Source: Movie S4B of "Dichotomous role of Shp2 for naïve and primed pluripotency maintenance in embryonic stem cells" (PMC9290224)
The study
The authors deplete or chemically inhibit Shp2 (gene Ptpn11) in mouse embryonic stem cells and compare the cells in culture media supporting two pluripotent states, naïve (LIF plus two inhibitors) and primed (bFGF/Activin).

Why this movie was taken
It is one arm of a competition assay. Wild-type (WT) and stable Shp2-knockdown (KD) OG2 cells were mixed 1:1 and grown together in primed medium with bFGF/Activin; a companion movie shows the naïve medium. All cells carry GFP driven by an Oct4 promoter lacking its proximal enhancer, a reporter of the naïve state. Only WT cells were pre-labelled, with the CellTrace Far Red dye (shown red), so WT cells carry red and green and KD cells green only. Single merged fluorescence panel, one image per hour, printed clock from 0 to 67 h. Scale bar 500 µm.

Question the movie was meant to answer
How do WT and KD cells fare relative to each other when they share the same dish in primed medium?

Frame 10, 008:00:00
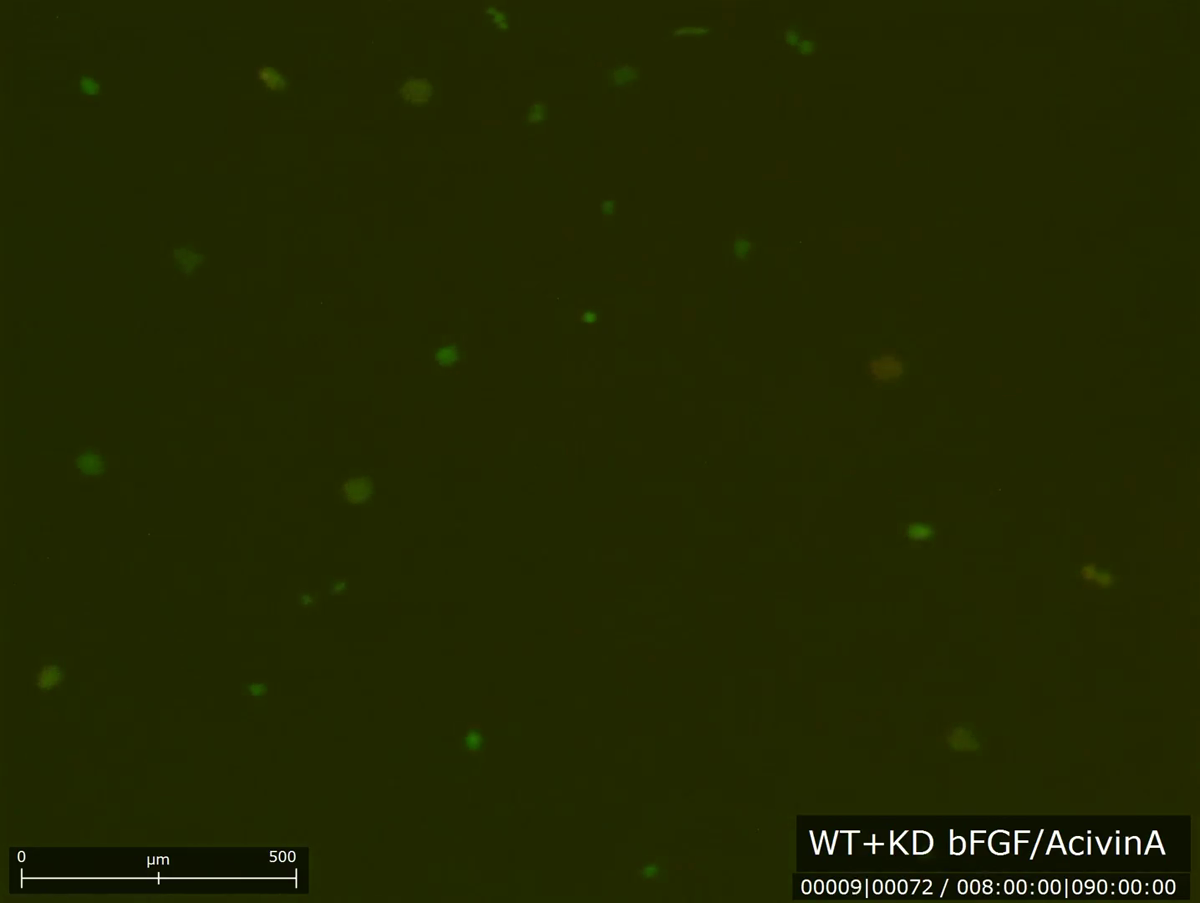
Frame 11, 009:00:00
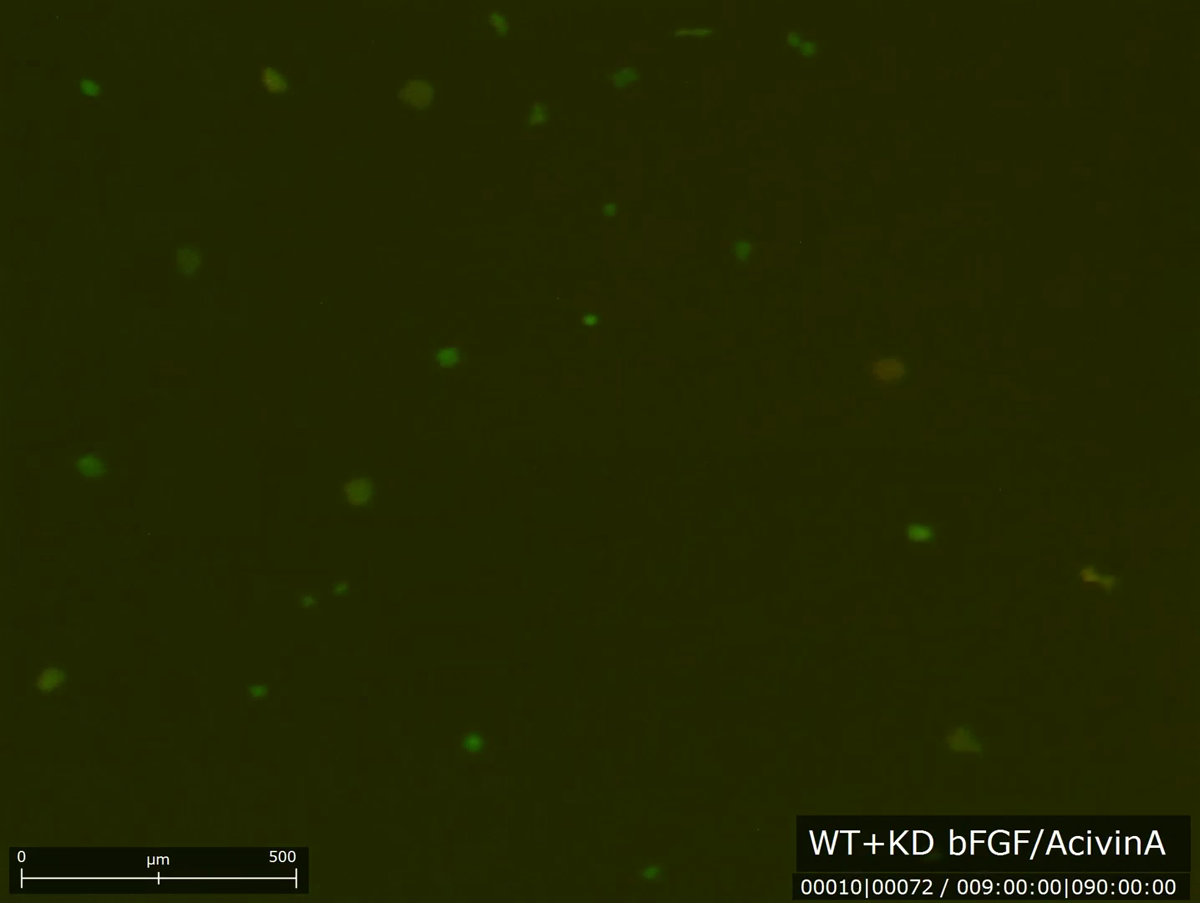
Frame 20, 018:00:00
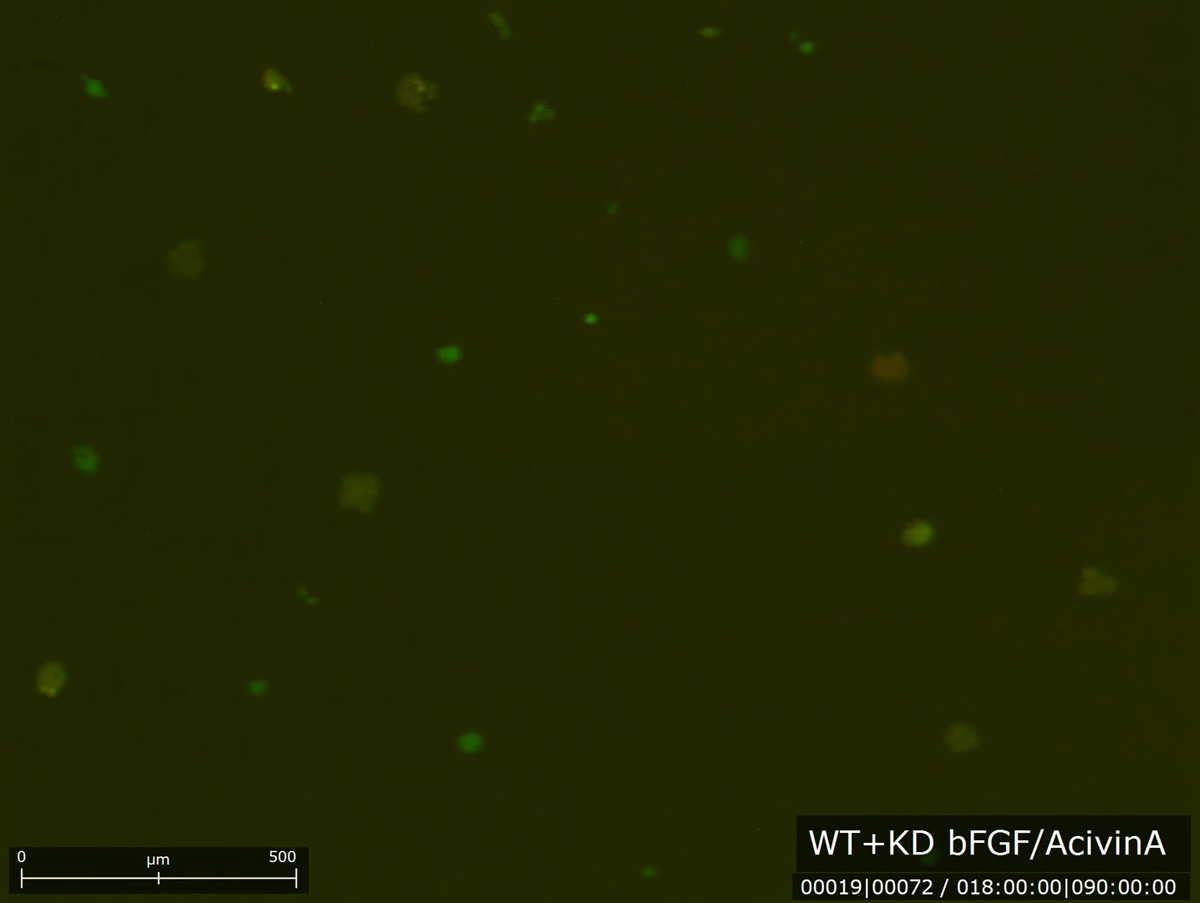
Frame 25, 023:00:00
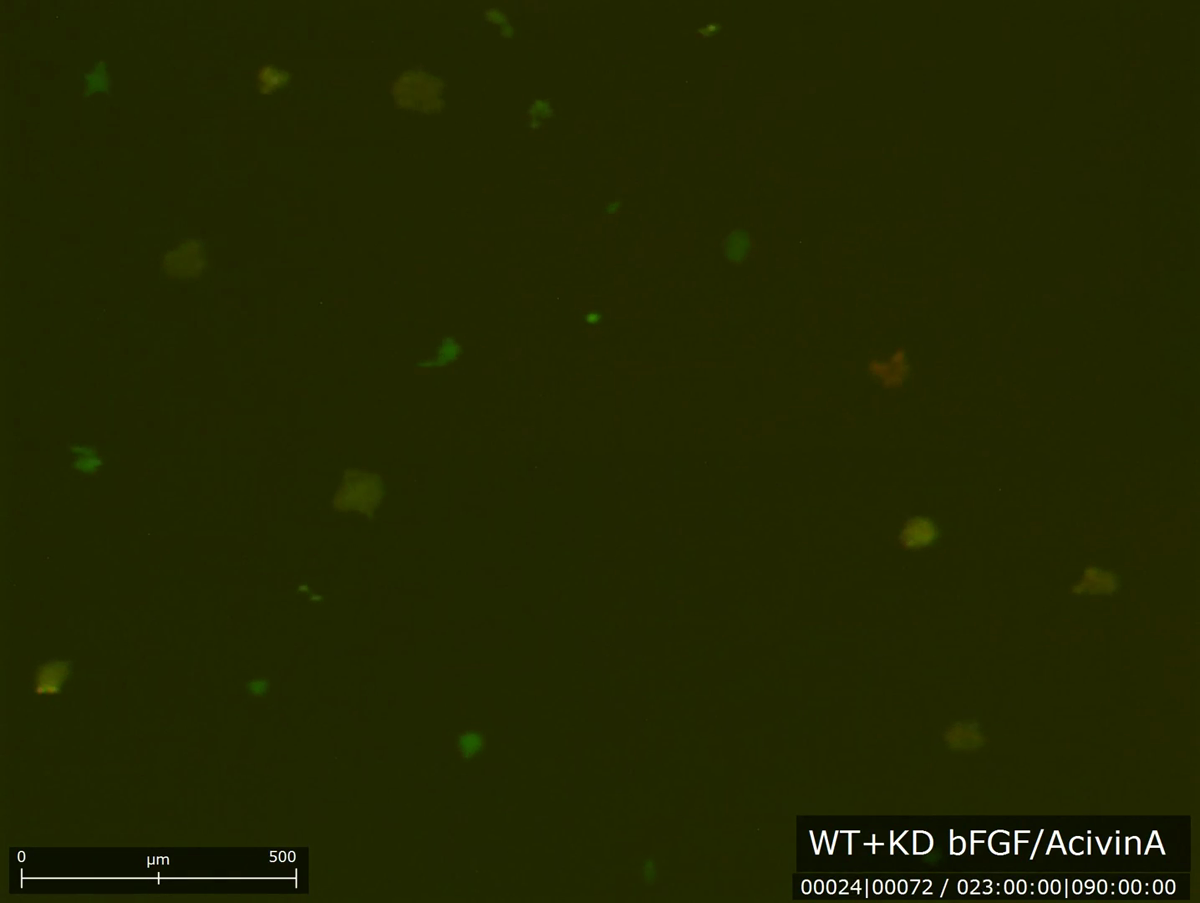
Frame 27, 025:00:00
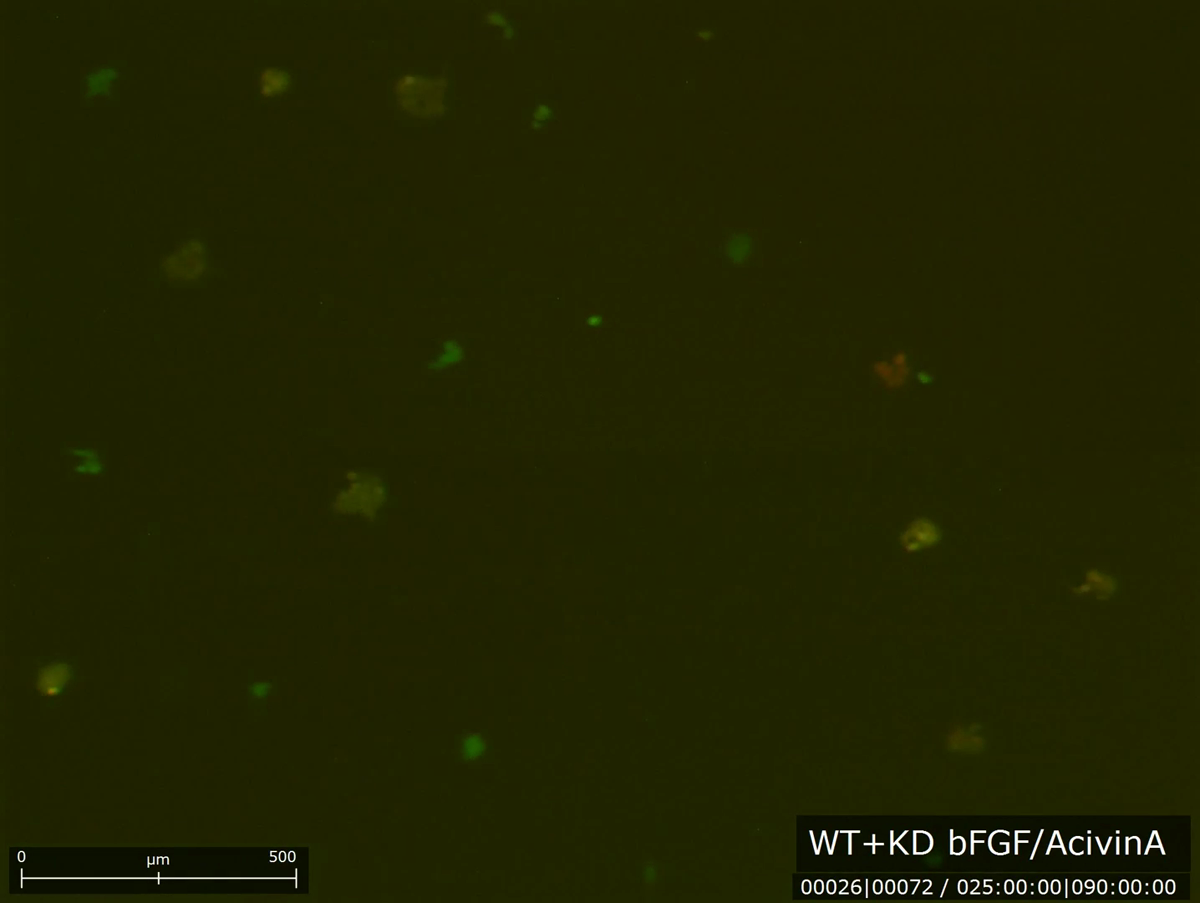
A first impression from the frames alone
CellTrace signal climbs with WT colony growth instead of diluting. Frames show WT colonies moving from mostly GFP-like to strongly CellTrace-weighted while they enlarge, and the summary records total signal per colony rising several-fold or more. A covalent dye can only be shared out at division, so total colony signal should not rise. GFP-only colonies next to them stay almost free of the signal, so a common display gain or general medium fluorescence does not easily explain it. Inference: WT cells may make the signal, through an inherited red label, metabolic autofluorescence that rises on naive exit, or a channel mix-up. If so, the channel cannot count divisions, although it may still mark WT identity.

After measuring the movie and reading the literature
"Dye-labelled" cells gain red as they grow
A red stain that should be shared out and fade as stem cells divide instead grew in all 16 red colonies measured, in both culture media, so the red is probably something these cells make and pass on, not the dye named in the paper, although no test of the cells themselves was possible.

The decisive tests, undyed WT cells in the same red channel and raw fixed-exposure images, could not be run. What follows rests on compressed video.

CellTrace Far Red binds covalently to a cell's proteins and is shared out at division. A dyed colony can keep or lose its total red, but not gain it. Here 9 of 9 red colonies gain: seven by 3.3-25-fold, and two, right and upper-left, by nearly 80-fold from a start close to the background limit. Red per pixel also rises in all nine, and whole-field red grows 13-fold. The first reader's observation is confirmed.

A common display change is unlikely. Red background stays at 30-34, background noise changes less than 2-fold, and late in the movie some colonies lose red while others gain. Four GFP-only colonies remain near zero.

The companion movie in LIF+2i repeats it: 7 of 7 red colonies rise 9.6-53-fold. Whole-field red grows 40-fold over a 30-fold area increase. Three of four knockdown colonies there brighten in GFP with almost no red; the fourth reaches red of about 9% of its green. So the signal does not need exit from the naive state, which counts against autofluorescence on exit. Not every measure agrees: one of the seven dims per pixel, and in two red grows slower than area. The authors' dual-reporter cells lose red in LIF+2i, so the measure can detect a fall, and WT cells were probably not that line.

Two of nine main-movie colonies are green at the start and turn red from about frames 12-20. Figure 3C shows the same between 0 and 24 h. Preloaded dye should not do this.

The Methods passages name the dye and no red transgene. Figure 3C prints red patches that enlarge, but the passages read do not discuss it and the graph uses GFP area at 72 h.

Seen: red grows with the colonies in two movies. Inferred: an undeclared or misrecorded genetic red label in WT cells, about 70%; its identity is untested. A state-dependent rise in primed medium is possible (0.12), but colony shape and reporter maturation confound it. Inherited red protein following growth is known, so the value is methodological: red here should not be used to count divisions. It may still mark WT, but that identity is circular in this movie, and the two colonies red-free at 0 h would then have been called knockdown. The competition result is neither tested nor overturned.

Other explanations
1. Retained CellTrace with changed display or exposure, about 10%. For: compressed contrast-set video; Fig. 3C panels use different contrast (0 h LIF+2i background is black); noise up as much as 1.9x. Against: flat red background, colonies moving in opposite directions at once.
2. Dequenching or late uptake of leftover dye, about 6%. For: 24 h pre-treatment. Against: rise over 50-70 h that tracks biomass; most KD neighbours do not take it up.
3. Metabolic autofluorescence rising on naive exit, about 4%. Against: it also rises in LIF+2i and 3 of 4 KD colonies there lack it; low autofluorescence for this dye's window in B cells.
4. GFP bleed-through, about 1%. For: the one KD exception. Against: other bright KD colonies lack red; red rises while GFP per pixel falls (22.5->6.5 in the right colony).
5. WT cells are the Oct4-dPE-GFP/dDE-RFP dual reporter, about 9%. This is cell-made too but is counted separately from the 70%. For: red gains on green in bFGF/Activin and R/G falls in 4 of 7 S4A colonies, clearly in 2; the authors had the line. Against: its red falls in LIF+2i (S5B) while S4A red climbs 40x.

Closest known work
Nearest, opened by passages: PMC4505884, cells stably expressing E2-Crimson whose signal follows tumour growth because the label is inherited, in contrast to dyes that dilute. Same: signal grows with cell number. Differs: the label there is declared; here it is inferred.
PMC6446909, opened by passages: CellTrace dyes bind covalently, are diluted at division and are not passed to neighbours. Same dye; opposite behaviour.
PMC11933299, opened by passages: OG2/GOF6 dual GFP/RFP line, GFP only with 2i, RFP only with bFGF/Activin; lists a CMV-Puro-RFP plasmid. A lead on reagents only.
PMC11646706, opened by passages: TASOR/HUSH across naive exit; background, no match.
PMC2876065, abstract only: mouse ES cells lose quantum-dot label within 48 h, the expected direction for a non-genetic label.
Left as new: only that this published CellTrace assay shows red growth instead of dilution.

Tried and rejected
Could not be run: undyed-WT control, raw channels, emission spectrum, flow cytometry, PCR. S2A was opened as an undyed-WT control but has no red channel (red about 0), so it says nothing.
Tested and disfavoured as main cause: common display gain, green bleed-through, general medium fluorescence, naive-exit autofluorescence and dual-reporter identity. Frames 1-2 are near-duplicates, with no effect on the result.
S5A: dual-reporter red rises in LIF only (439,690->1,997,276); S5D: rises then falls in bFGF/Activin (325,595->548,042->297,834). S5A shows that a genetic red label can rise this way; S5D shows it need not.
A check gave no output and was replaced by a check. Checks were cropped off the colony and are not used.

